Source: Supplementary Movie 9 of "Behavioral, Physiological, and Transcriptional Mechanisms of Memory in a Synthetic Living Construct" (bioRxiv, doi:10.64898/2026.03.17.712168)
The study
The authors make basal Xenobots, roughly spherical motile bodies that form from pieces of Xenopus laevis embryonic ectoderm (animal caps) with no sculpting, scaffold or genetic editing. They have no nerves or muscles; multiciliated cells are spread over their surface. The authors study how they move and how they respond to chemical stimuli.

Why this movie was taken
It is part of the basic description of movement, with no stimulus added. One mature (day 7) Xenobot is in 0.75X MMR medium containing fine carmine dye particles as flow tracers, in a glass depression slide, filmed through a dissecting microscope at 33 frames per second. Left panel: brightfield, showing the Xenobot and tracer particles. Right panel: the same recording processed with Flowtrace, which draws the paths of moving particles as bright streaks; moving edges of the Xenobot can also streak. The label "Arcer/Straightliner" is the authors' name for one of three movement classes. No clock or scale bar is visible in the frames supplied; playback speed is not stated.

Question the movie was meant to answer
How does the Xenobot move, and what is the pattern of fluid flow around it?

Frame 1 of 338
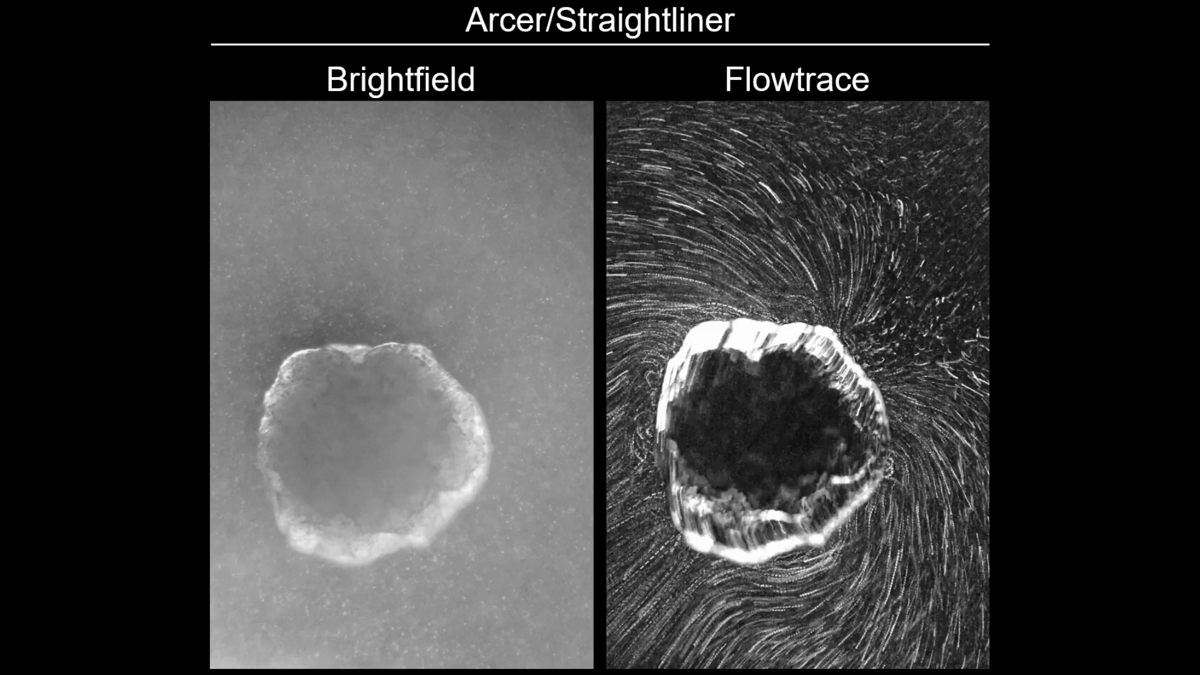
This Xenobot is a ball of embryonic ectoderm that has matured into an epidermis-like tissue without nerves or muscle. In Xenopus skin, each multiciliated cell carries a hundred or more motile cilia, set among mucus-secreting cells and ionocytes. Dynein-driven beating pushes fluid along the surface, and at this scale, where viscosity dominates, the reaction moves a free body the opposite way. The net path should therefore depend on where these cells lie and how their beats align: balanced thrust gives straight travel, while a lateral bias gives an arc. The movie tests this with no stimulus, using carmine particles to reveal the flow.

The cilia are too small to resolve, but the tissue is evidently already pumping: long, ordered particle paths sweep around the body and extend roughly a body width away. The field is asymmetric, with paths gathering at one shoulder beside the notched side, short disordered streaks beyond it, and tight curls at both flanks, suggesting uneven ciliary drive. Streaks alone do not give flow direction. The body's own edges are smeared along a common axis, most broadly at the notched side, so it is probably translating already, perhaps notch-first; later frames must confirm this. The irregular, lobed outline fits unsculpted self-assembly.

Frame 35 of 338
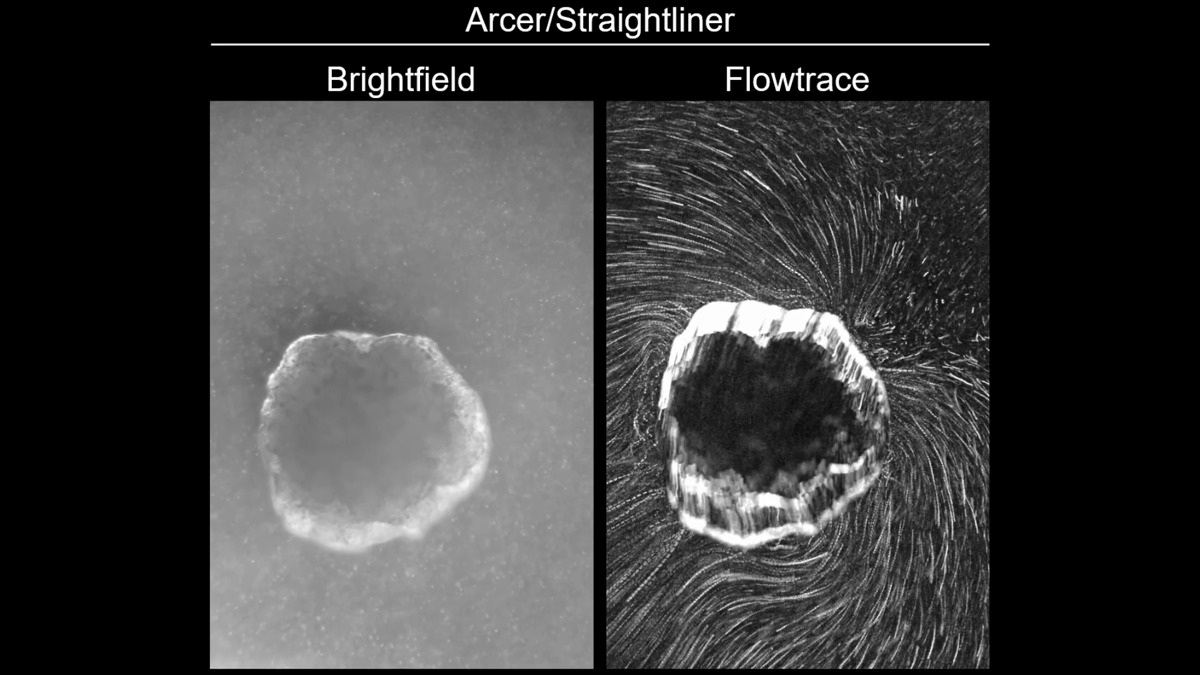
The Xenobot is swimming notch-first, confirming the direction suspected earlier: its body advances about 5% of its diameter and already rotates about 4 degrees, clockwise in this view, although its path is still straight. The notch and lobes keep their form, so nothing here suggests crawling or shape change. Surface ciliary beating remains the likely motor, though beating itself is unresolved. Drift is unlikely, because tracers just beyond the shoulder beside the notch stay almost still while the body moves.

Following tracers in brightfield supplies the flow direction that the streaks lack. Fluid leaves the notched front and bends toward the flank away from that shoulder. On the shoulder's own flank it runs rearward, then sweeps behind the body. Fluid leaves fastest at the rear corner diagonally opposite the shoulder, as a jet about five times faster than the Xenobot swims. Paths at the shoulder therefore fan out rather than gather, and the ciliary drive is probably lopsided.

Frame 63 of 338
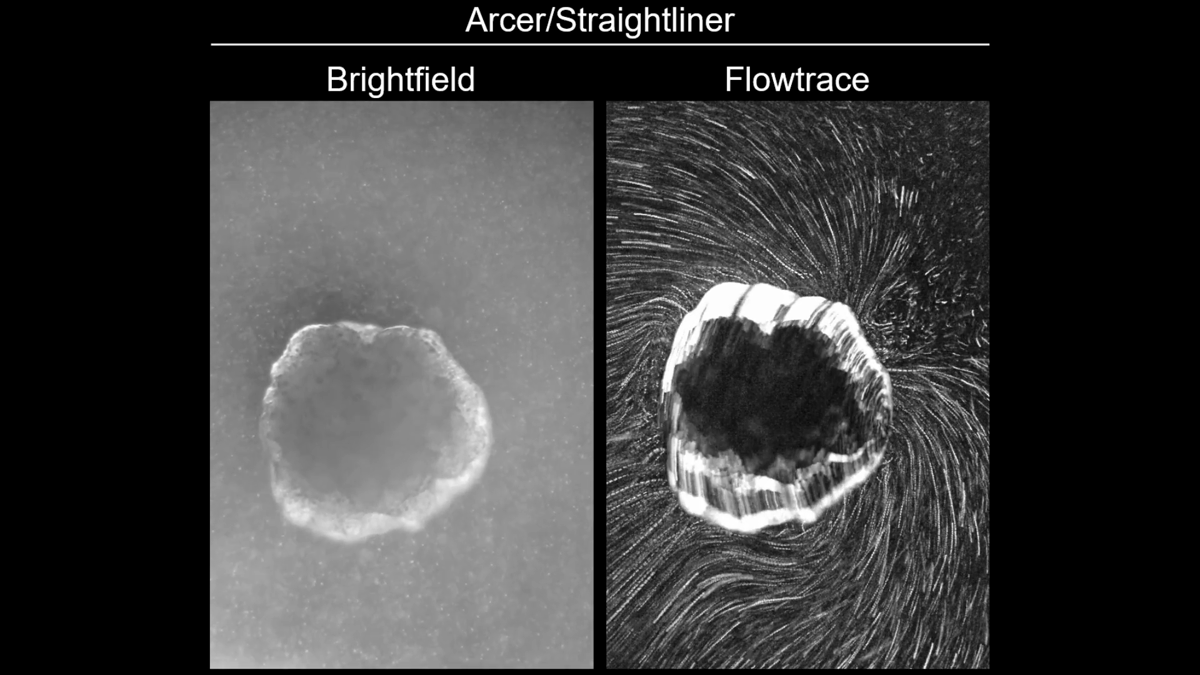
The Xenobot keeps gliding notch-first and turning clockwise, though it rotates more slowly than before. Its front and rear edges advance together by about 4% of a body diameter while it turns by just under 2 degrees, or 5 to 6 degrees since the start. The Flowtrace outline shifts further because that panel runs ahead of brightfield and merges a long stretch of motion, so I take the pace from brightfield. The notch and lobes keep their arrangement, so the tissue moves as an almost rigid body.

The front lobes track obliquely toward the shoulder beside the notch, while the rear margin tracks almost straight forward, as expected of slight rotation added to translation. Uneven ciliary thrust is the likely cause. An arc now seems more likely than a straight line, though the path is still short.

The flow keeps its layout, with the jet still leaving the same rear corner, which suggests a stable ciliary drive. Only a small tangle of paths behind the rear margin fades, perhaps tracer carried away or left behind.

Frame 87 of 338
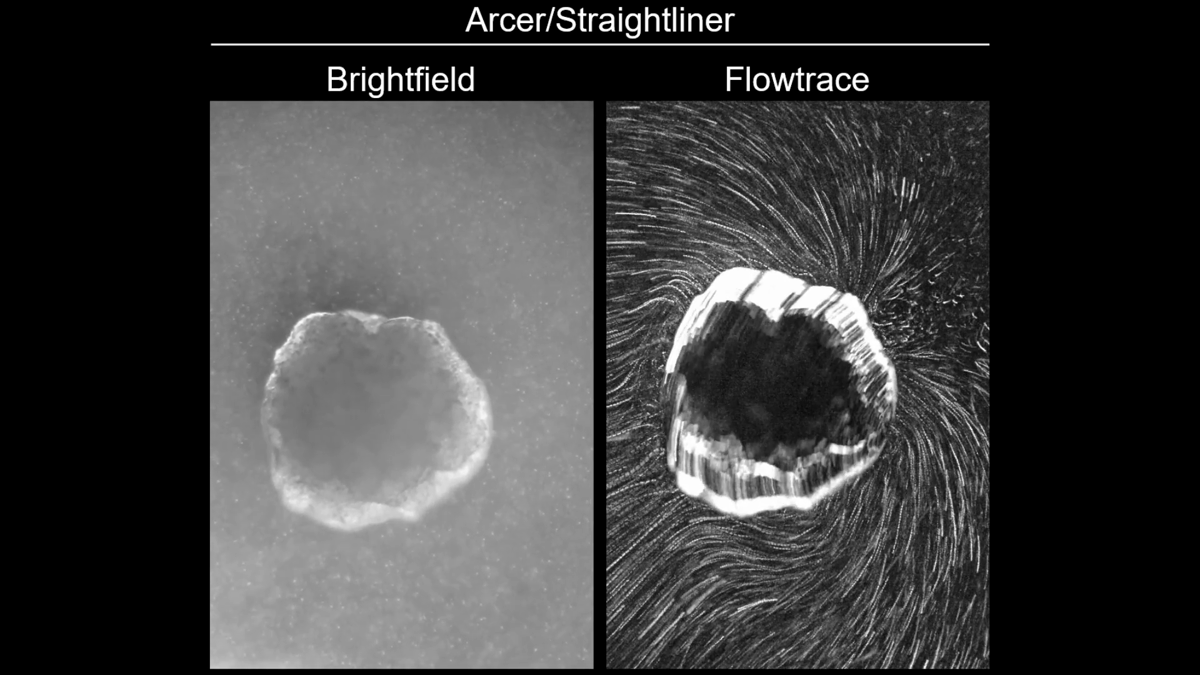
The Xenobot is turning as it swims, and the heading of its body is changing faster than the direction of its path. The body advances by about 5% of its diameter, slightly faster than before. The notch slides sideways toward the shoulder beside it while the rear margin moves almost straight ahead, a rotation of about 2 degrees clockwise that brings the total to 7 or 8 degrees. The path itself is still nearly straight.

In viscous flow, turning without an outside torque requires a lopsided ciliary drive. The tracers show such a bias: fluid leaves the outer rear corner, on the flank away from the turn, at four to five times the swimming speed, while fluid ahead of the front is swept toward that same flank. Either the jet or the sideways sweep could turn the body, and uneven drag near the glass could contribute, so the source of the torque remains a guess.

The flow layout persists and its rear bends stay close behind the advancing body, as expected if the pumping tissue carries its flow pattern with it.

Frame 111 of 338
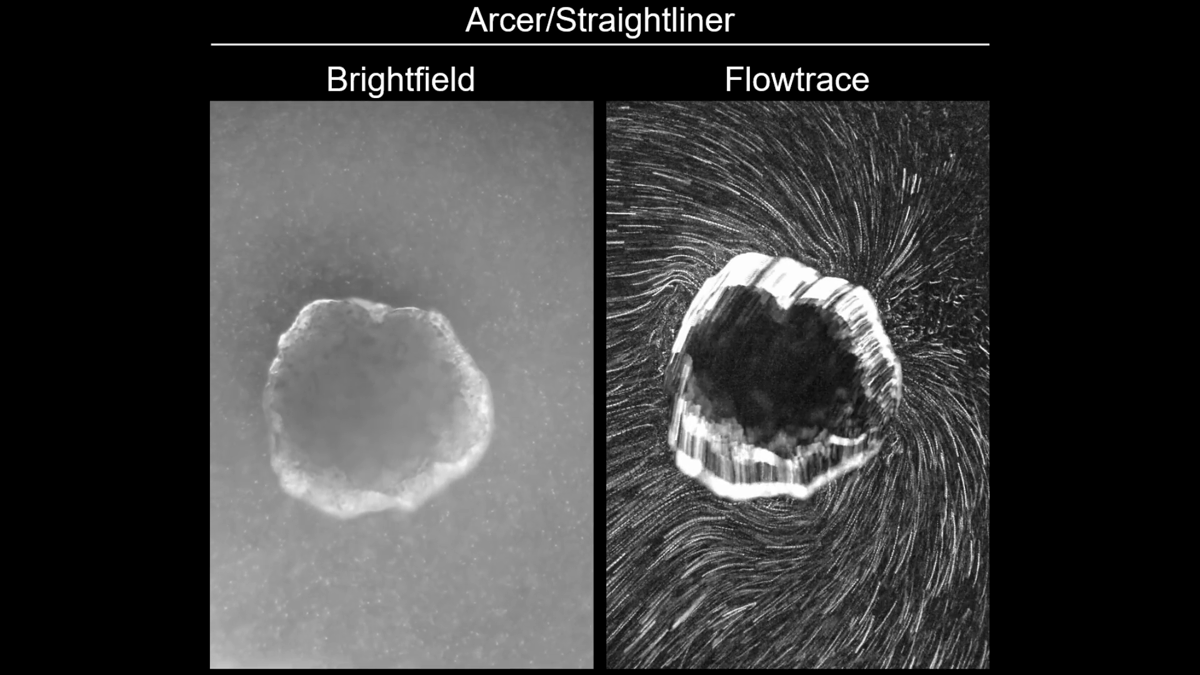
The Xenobot keeps up both its forward glide and its clockwise turn. It advances about 5% of a body diameter, close to its previous pace, while the notch slides toward the inner shoulder and the rear margin barely shifts sideways. That is a rotation of 2 to 3 degrees with the lobes holding their arrangement, so the turn is sustained rather than a passing wobble. If the path comes to follow this heading, the arc's radius would be only about one to two body diameters.

Steady turning beside steady speed points to a fixed bias in the ciliary drive, probably set by where the multiciliated cells lie and how their beats are oriented, rather than by moment-to-moment steering. The flow fits this: the outer rear jet and the rearward stream along the inner flank both persist. The patch of short, disordered streaks beyond the inner shoulder is nearly still fluid, because tracers in brightfield hardly travel there. It lies where the stream leaving the front and the stream leaving the inner flank part company.

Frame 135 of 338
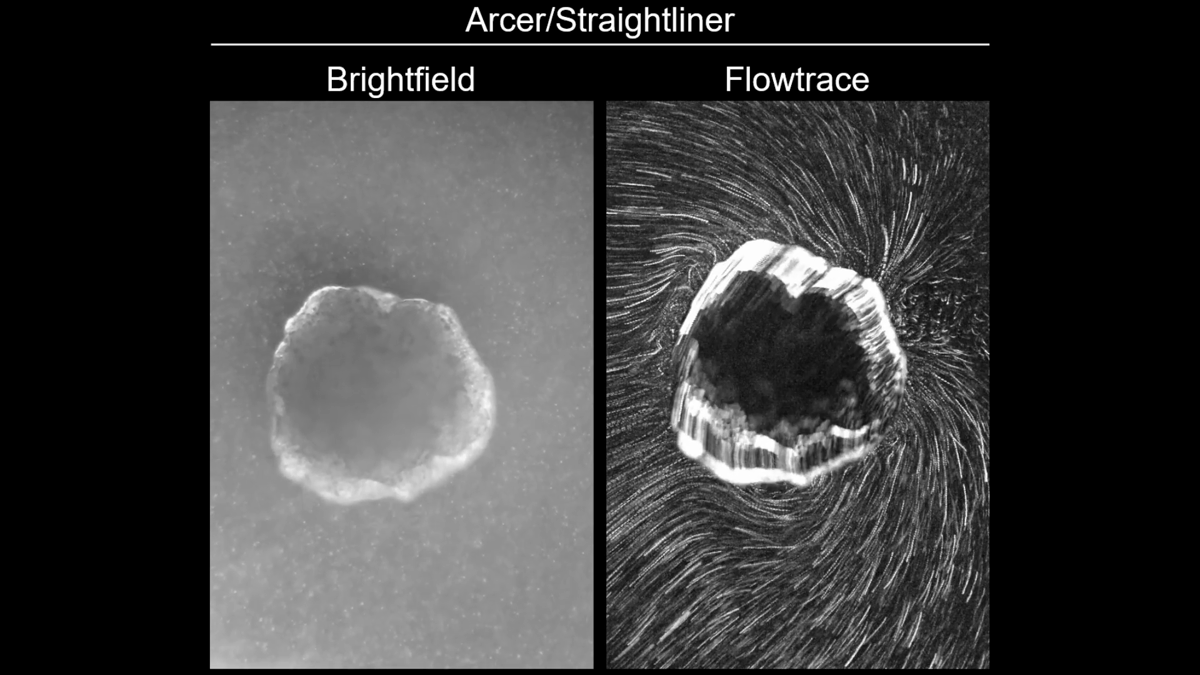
The Xenobot is still swimming along a clockwise arc, and its path now bends with its heading. It advances by about 5% of a body diameter with no visible pause, rotates by about 3 degrees, and its direction of travel swings by several degrees toward the inner side after staying almost constant. Both flanks edge toward that side, which they barely did early on. This is what is expected if the thrust is fixed to the tissue and turns with it.

The flow supports this. Fluid still fans out from the inner shoulder, the nearly still patch stays beside it, and the bends behind the rear margin follow the body toward the outer rear jet. Flowtrace paths at the outer front flank curl more tightly than before, perhaps because the body is moving into fluid that its front sweeps sideways, though a local change in beating cannot be excluded. Nothing here requires active steering.

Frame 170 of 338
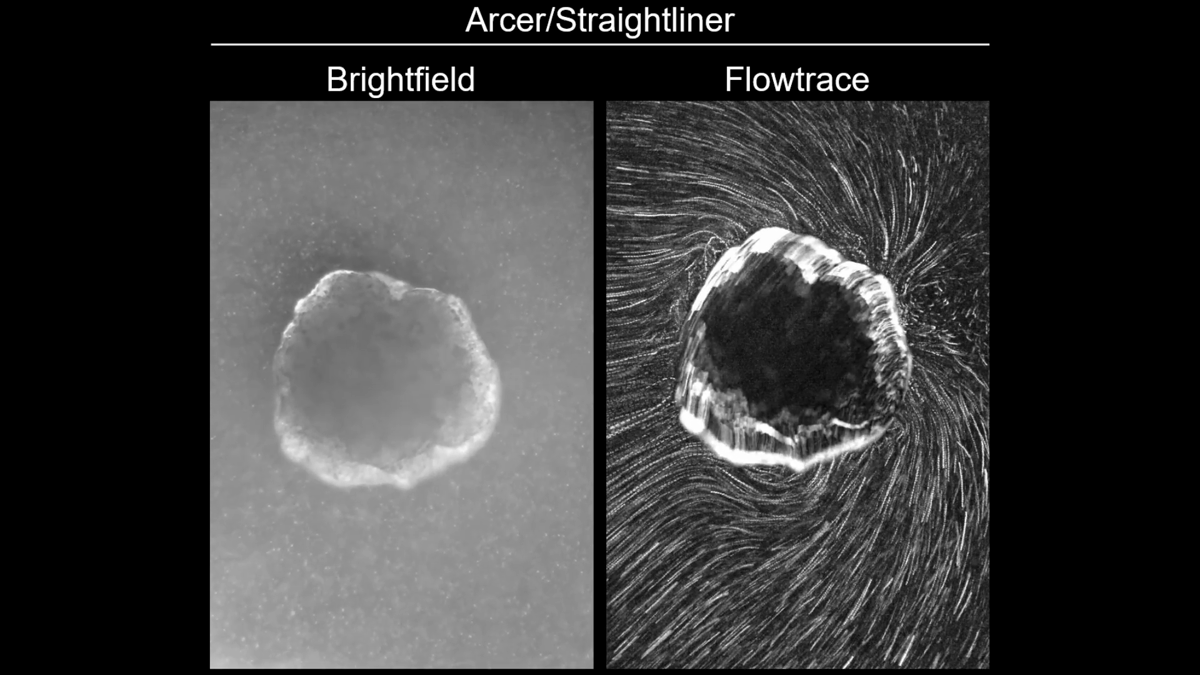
The Xenobot keeps its notch-first glide and clockwise turn, with the coupling between them nearly unchanged. It travels about 7% of a body diameter, including 2 to 3% sideways toward the turn, while its body rotates by roughly 4 degrees. Allowing for the longer interval, pace and turning rate resemble the previous ones, and the radius is about one diameter. The lobes hold their arrangement, which continues to favour a bias in ciliary drive built into the tissue over steering or bending.

The flow pattern turns too. Beyond the inner shoulder, fluid leaving the front now fans across part of the region where tracers were nearly still, and the still patch has swung toward the inner flank. The outer rear jet has swung the same way round, so quiet and strong regions move with the tissue rather than staying in place. At the outer front flank, Flowtrace paths form small loops; fluid a short way out leaves sideways rather than running into an oncoming stream, so their cause is open.

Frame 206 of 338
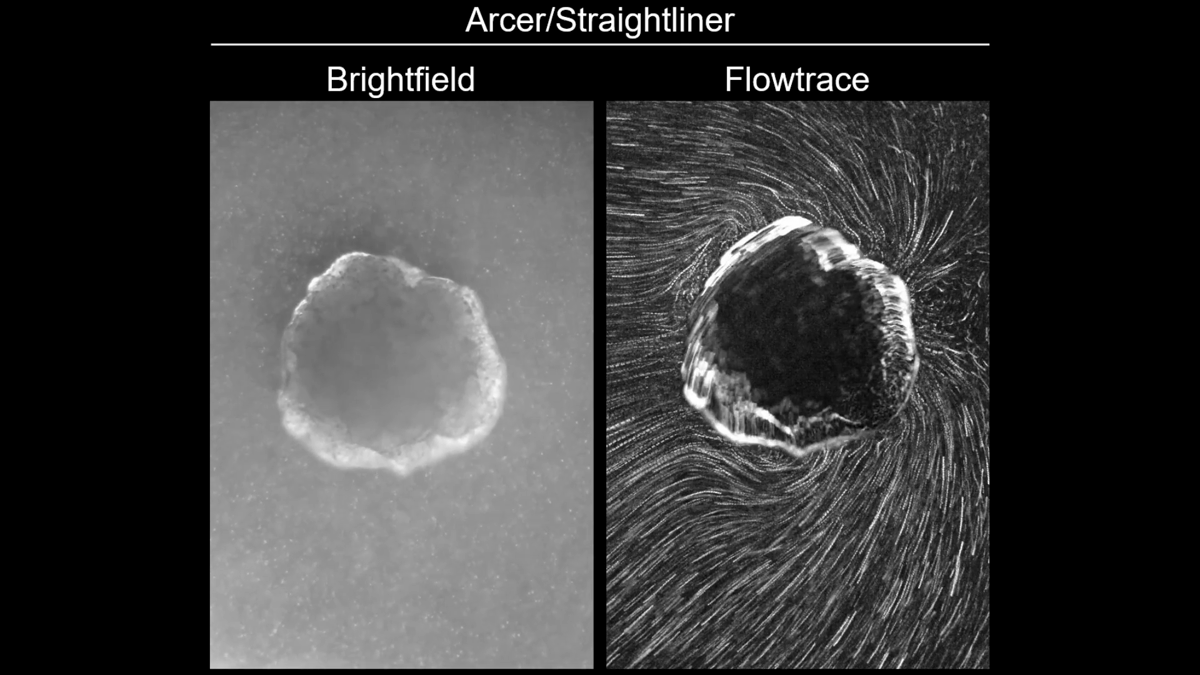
The Xenobot is still swimming along its clockwise arc, and it turns faster than in the interval before. It advances about 7% of a body diameter without a visible pause while rotating by roughly 5 degrees, at nearly unchanged swimming speed. The radius is therefore slightly under one diameter. The outer flank moves forward farther than the inner shoulder and the lobes keep their arrangement, as expected of a stiff tissue turned by lopsided ciliary thrust.

The small loops at the outer front flank fade in Flowtrace and give way to smoother paths bending along the surface, so they were short-lived. In brightfield, tracers beside this flank keep leaving outward at much the same speed, so a major switch in ciliary beating there is unlikely. Meanwhile the rearward stream along the inner flank, the bends behind the body and the outer rear jet persist.

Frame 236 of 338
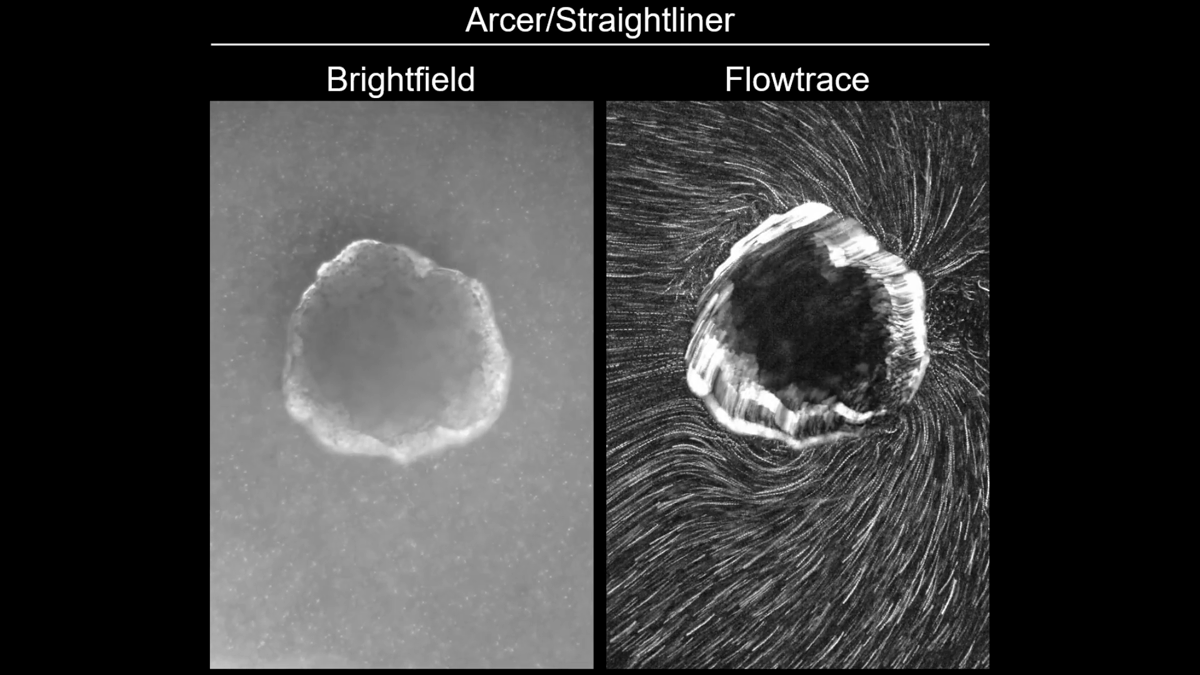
The Xenobot is still swimming notch-first and turning clockwise, but it turns more slowly than in the last interval. It travels about 6% of a body diameter, including 2 to 3% sideways toward the turn, and rotates by just under 3 degrees, so the radius returns to slightly over one diameter. The turning rate therefore fluctuates while the glide stays nearly even. With the lobes holding their arrangement, a fixed lopsidedness in ciliary drive with small variations remains sufficient. The smeared edges in Flowtrace broaden, but that panel has run well ahead of brightfield and reports a later stretch of swimming.

The jet still leaves the outer rear corner and tracers around the body keep their speed, so overall pumping looks steady. At the outer front flank, Flowtrace paths again hook tightly, with short irregular streaks just behind them; local flow there comes and goes while propulsion stays nearly even. Beyond the inner shoulder the nearly still patch persists between outward-fanning paths, swinging round with the body.

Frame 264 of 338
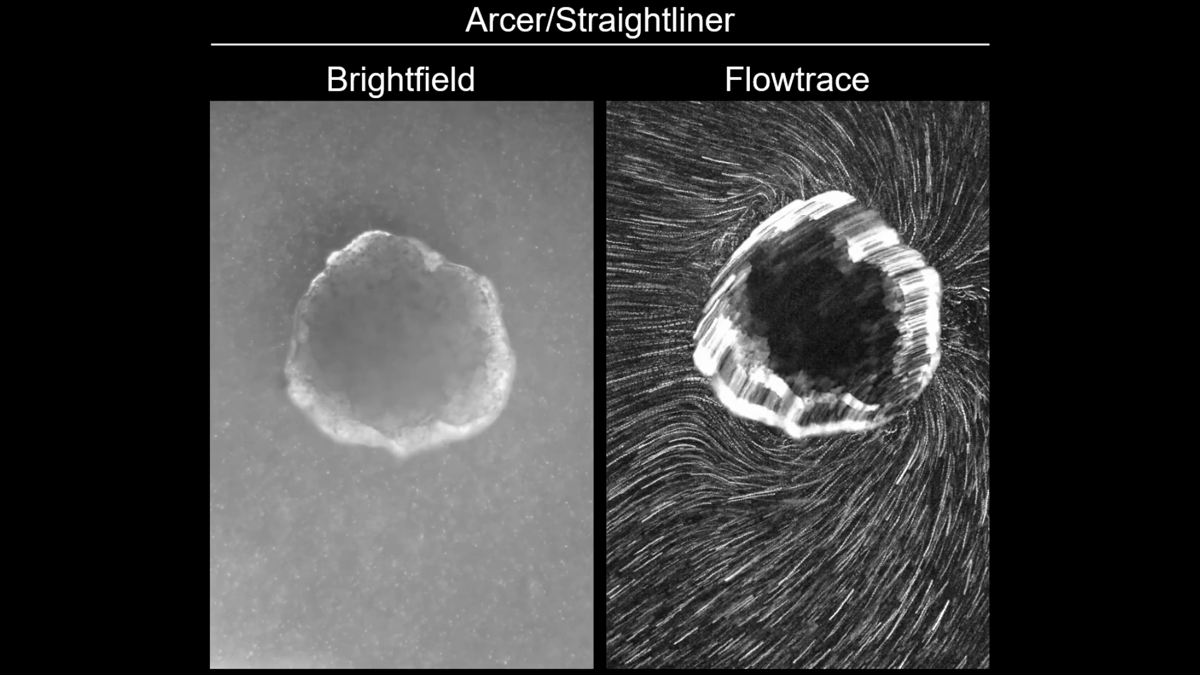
The Xenobot continues its notch-first, clockwise arc, but it swims about a quarter more slowly. It travels only about 4% of a body diameter, while still rotating by roughly 3 degrees, so the radius falls to about 0.7 diameters. Swimming slows without the turn slowing, so this is not an even reduction of the whole drive.

The tracers show no matching fall in pumping: fluid around the body moves at nearly its earlier speed, and the jet at the outer rear corner is as fast as before. A small shift in how thrusts around the body balance, or more drag near the glass, would fit better than weaker beating, but the frames cannot separate these.

The hooked paths at the outer front flank move forward with the body, and the rear bends persist. The nearly still patch beyond the inner shoulder now lies closer to the surface in the Flowtrace view, apparently because the Xenobot is swimming into it.

